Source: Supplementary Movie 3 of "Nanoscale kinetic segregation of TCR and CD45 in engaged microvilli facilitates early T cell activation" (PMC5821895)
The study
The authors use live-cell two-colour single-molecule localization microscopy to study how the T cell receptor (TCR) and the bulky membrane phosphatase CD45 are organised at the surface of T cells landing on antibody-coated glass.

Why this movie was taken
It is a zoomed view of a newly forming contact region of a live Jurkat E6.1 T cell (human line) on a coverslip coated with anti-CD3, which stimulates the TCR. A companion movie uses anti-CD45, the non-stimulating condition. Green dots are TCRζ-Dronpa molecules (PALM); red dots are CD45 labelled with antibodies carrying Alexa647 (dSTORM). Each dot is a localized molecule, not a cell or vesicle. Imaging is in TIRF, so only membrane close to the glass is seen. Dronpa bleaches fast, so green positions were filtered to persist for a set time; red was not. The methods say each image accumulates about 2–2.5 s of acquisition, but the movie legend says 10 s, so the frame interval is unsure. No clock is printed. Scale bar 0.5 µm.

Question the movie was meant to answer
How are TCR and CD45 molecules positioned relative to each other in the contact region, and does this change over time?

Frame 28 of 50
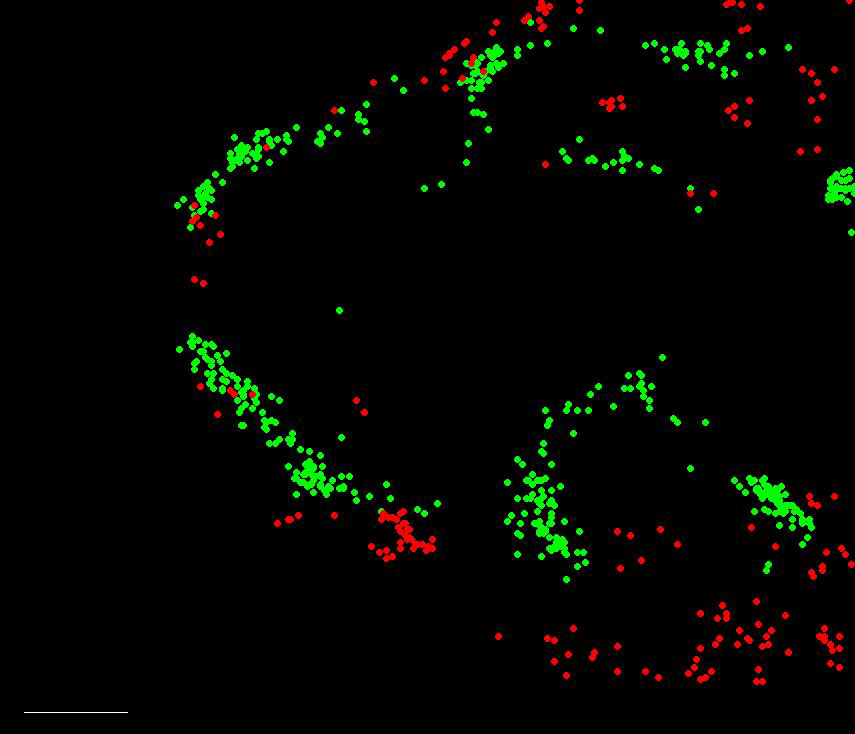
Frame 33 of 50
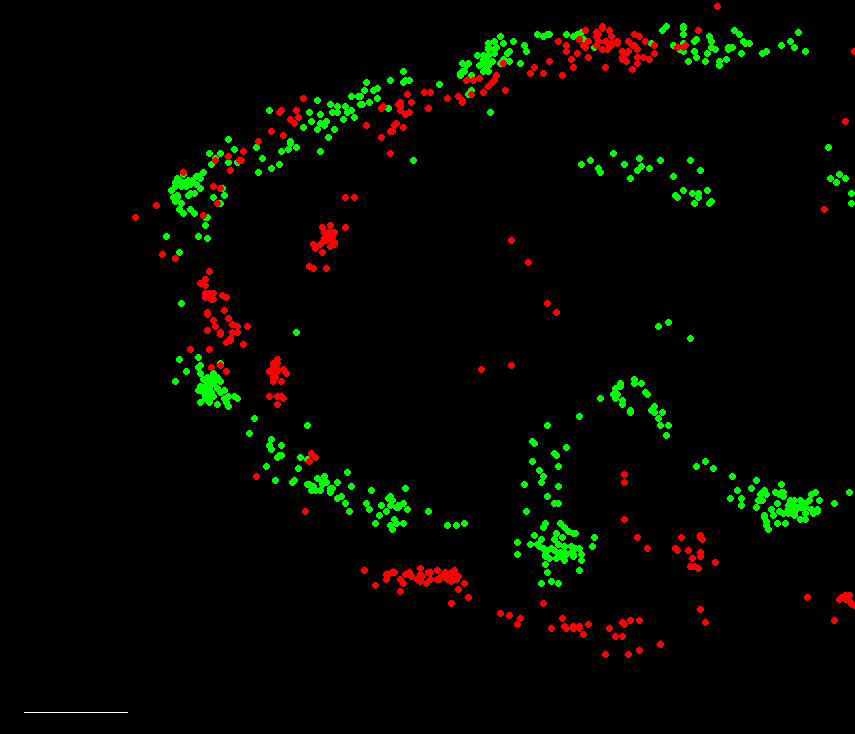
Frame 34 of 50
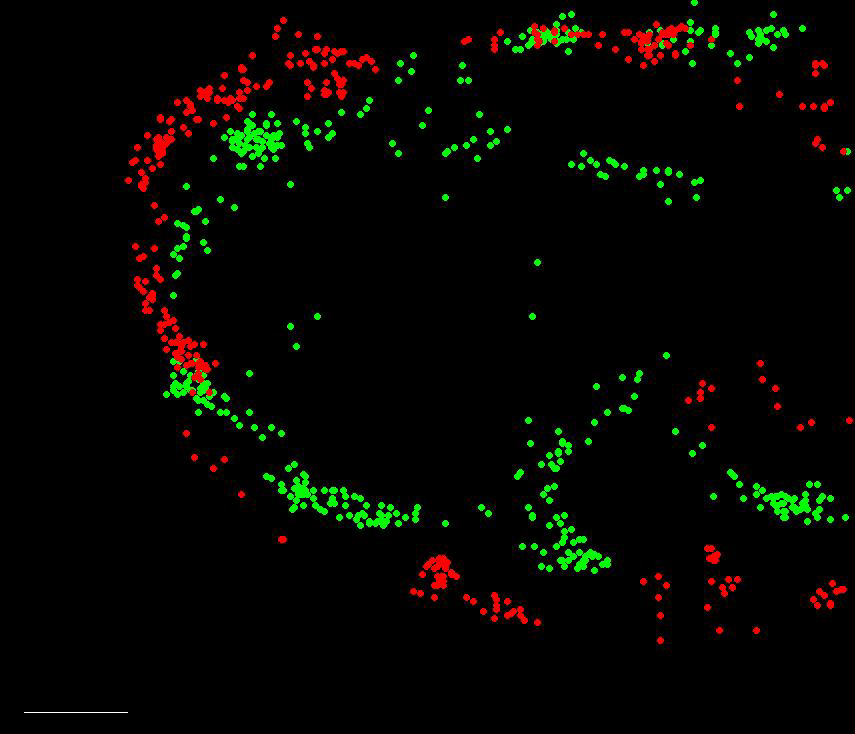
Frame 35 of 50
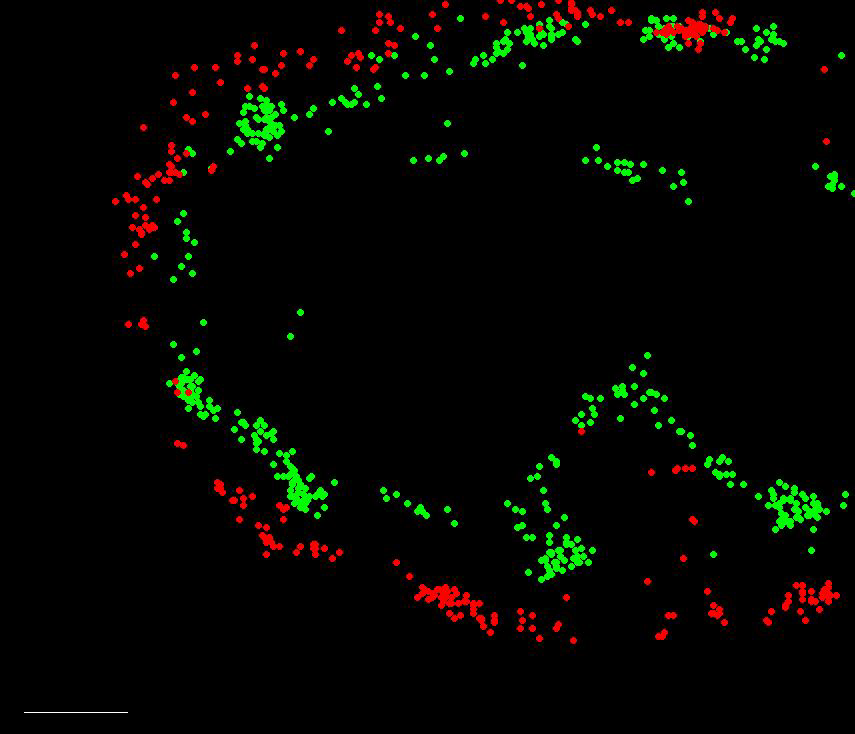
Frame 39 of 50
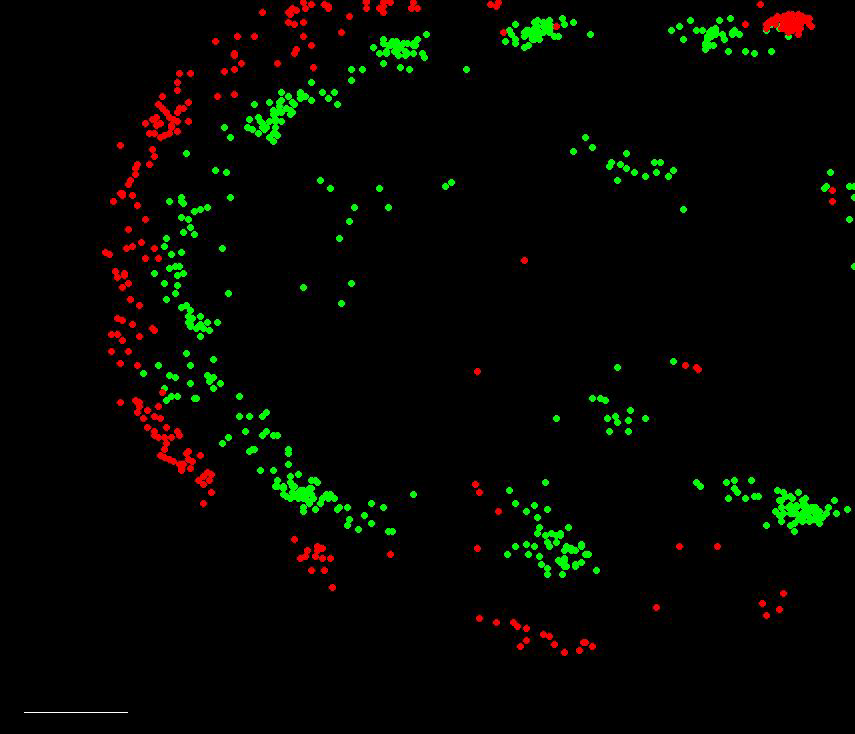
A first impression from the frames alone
A CD45 packet seems to travel along the rim in one direction for about 1.5 µm. Seen: dense CD45 lies beside the upper middle TCR patch at frames 28-30. It is farther right at each sampled frame (32, 33, 34, 35, 36, 37, 39, 40, 41) and leaves at the corner by about frame 42. By eye it advances about 0.1-0.15 µm per frame, slowing toward the end. It tightens from a loose strand to a very compact cluster (frames 35-40) and passes TCR patches, one of which stays put while the next creeps the same way. The notes describe only the last part, as a local slide. Inference: diffusion should not keep one direction for 13 frames. A lateral edge wave, a travelling membrane fold or ruffle, or CD45 coupled to tangential actin flow could carry it. With TCRs anchored by anti-CD3, CD45 could be moved past them, so local segregation here would come from transport as well as size exclusion. The early part may be several clusters linked by eye.

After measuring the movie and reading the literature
A CD45 cluster slides along a contact's rim
In one spreading T cell, one compact cluster of antibody-labelled CD45 slid about 1.3 micrometres in one direction along the edge of a contact while the TCR patches around it hardly moved, but what moved it is untested and the antibody label itself can clump CD45.

Tests that would name the cause cannot be run here: no actin, membrane, depth or Fab-labelled channel exists for this event. The one independent movie that could be tested, Movie 4, shows no repeat (best chains 396-911 nm, p 0.05-0.27). What follows is one packet, in one contact, of one Jurkat cell.

The packet is real. From frame 32 to about 42 a compact CD45 cluster moves right along the upper rim and leaves the field, drawing a single oblique streak in a space-time plot. It averages 131 nm per frame, and its mean squared displacement grows almost as time squared. A linker finds it as the only qualifying chain, 1,304 nm net, against none in 500 shuffles. That needed a loosened tolerance: the strict setting finds nothing in Movie 3 and a middle one only frames 32-37. In Movie 1, the same recording, all six settings return it first. TCR positions shift by 26 nm meanwhile, so drift does not explain it. It slows, tightens only modestly, and crosses a TCR patch in projection.

Frames 28-31 do not hold: faint peaks, none at frame 31. The path is about 1.3 um in 10 frames. Fig. 2a implies 5 s per frame and 26 nm/s; Methods imply 52-66 and the legend 13 nm/s.

The cause is untested. CD45 was stained with primary and secondary antibodies; a referee predicted patching and capping, and the authors agreed clustering may occur, while their direct-primary control gave similar separation. The best account, about even odds, is a label-enlarged CD45 aggregate drawn along by cortical or edge motion. The speed range brackets that of Jurkat TCR microclusters, but those move inward. A membrane fold or closing gap between contacts is next, since the packet ends at the junction; a vesicle above the TCR layer would explain the crossing.

I found no general behaviour: a weak test of common rim direction was negative in two Movie 1 contacts and Movie 4. A second, shorter Movie 1 track in the same contact is less secure.

Figs 1 and 2 and Supplementary Figs 4 and 5 show stills, averages and models, not tracks, and Fig. 2a stops before the event. The nearest paper opened reports actin-driven TCR clusters; what is left as new is one CD45 packet along a rim. It deserves a Fab-label check and does not alter the segregation story.

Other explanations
1. Travelling membrane fold or ruffle, or the closing gap between contacts, bringing changing CD45 molecules into TIRF (25%). For: follows the border and ends at the junction, where a loose strand replaces it. Against: compact, near-constant dot number. Test needed (membrane dye) cannot be run.
2. Vesicle or internal aggregate above the TCR layer (15%). For: compact, crosses a TCR patch in projection. Against: keeps to the rim; slow for microtubule transport (established knowledge). Live depth data absent.
3. CD45 pushed ahead by an expanding TCR patch (5%). For: green spreads right behind it in the plot. Against: it first crosses a TCR patch; retained green positions lag.
4. Different clusters linked by eye (about 3% for frames 32-41, since the chain depends on tolerance in Movie 3 but not in Movie 1; likely for 28-31).
5. Free diffusion (<2%: exponent about 1.9, one track).
6. Stage drift or overlapping accumulation windows (<1%: 26 nm green shift and 0.5% repeated red positions; windows stated as non-overlapping).

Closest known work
Nearest opened: PMC12936205 (passages). Same: clusters of a T-cell surface receptor carried directionally by actin at 42-46 nm/s. Differs: TCR not CD45; inward or outward, not along a border; its outward actin waves are absent in Jurkat. Left as new: one CD45 packet going along a rim.
PMC5821895 (opened, the source): same movie, static and averaged segregation, no directed CD45 motion.
Not opened, abstract openings only: PMC3914813 (protrusions travelling along the cell perimeter; no CD45); PMC2912367 (altered actin flow in restricted synapses); PMC8222282 (CD45 pre-excluded from microvilli tips, static). Five topic searches plus one on capping (no relevant hit) found no rim-travelling CD45 cluster. Antibody-driven patching and capping of lymphocyte surface proteins is established knowledge.

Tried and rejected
DBSCAN on separated dots failed because dense dots merge; replaced by red-area density.
Strict linker missed the visible Movie 3 track, so the Movie 3 p value follows one retuning; settings scan reported in full.
Rim-wide test for a common direction: p 0.23 and 0.27 in two Movie 1 contacts, with opposite signs, and 0.93 in Movie 4. Movie 3 gave a positive asymmetry (0.82) but without a null, and the fitted ellipse clipped the track; the test also missed the packet in its own Movie 1 contact, so it is a weak negative. No support for general rotation.
Second Movie 1 track (640 nm, frames 51-56) lies in dense rim CD45 and is less secure.
Slow oblique streaks in the neighbouring Movie 1 contact after frame 55 were seen in the plot but not tested.
Movie 2: detector finds at most weak maxima, so its null result does not count.
Movie 1 to Movie 3 offset about +5 frames, not exact.

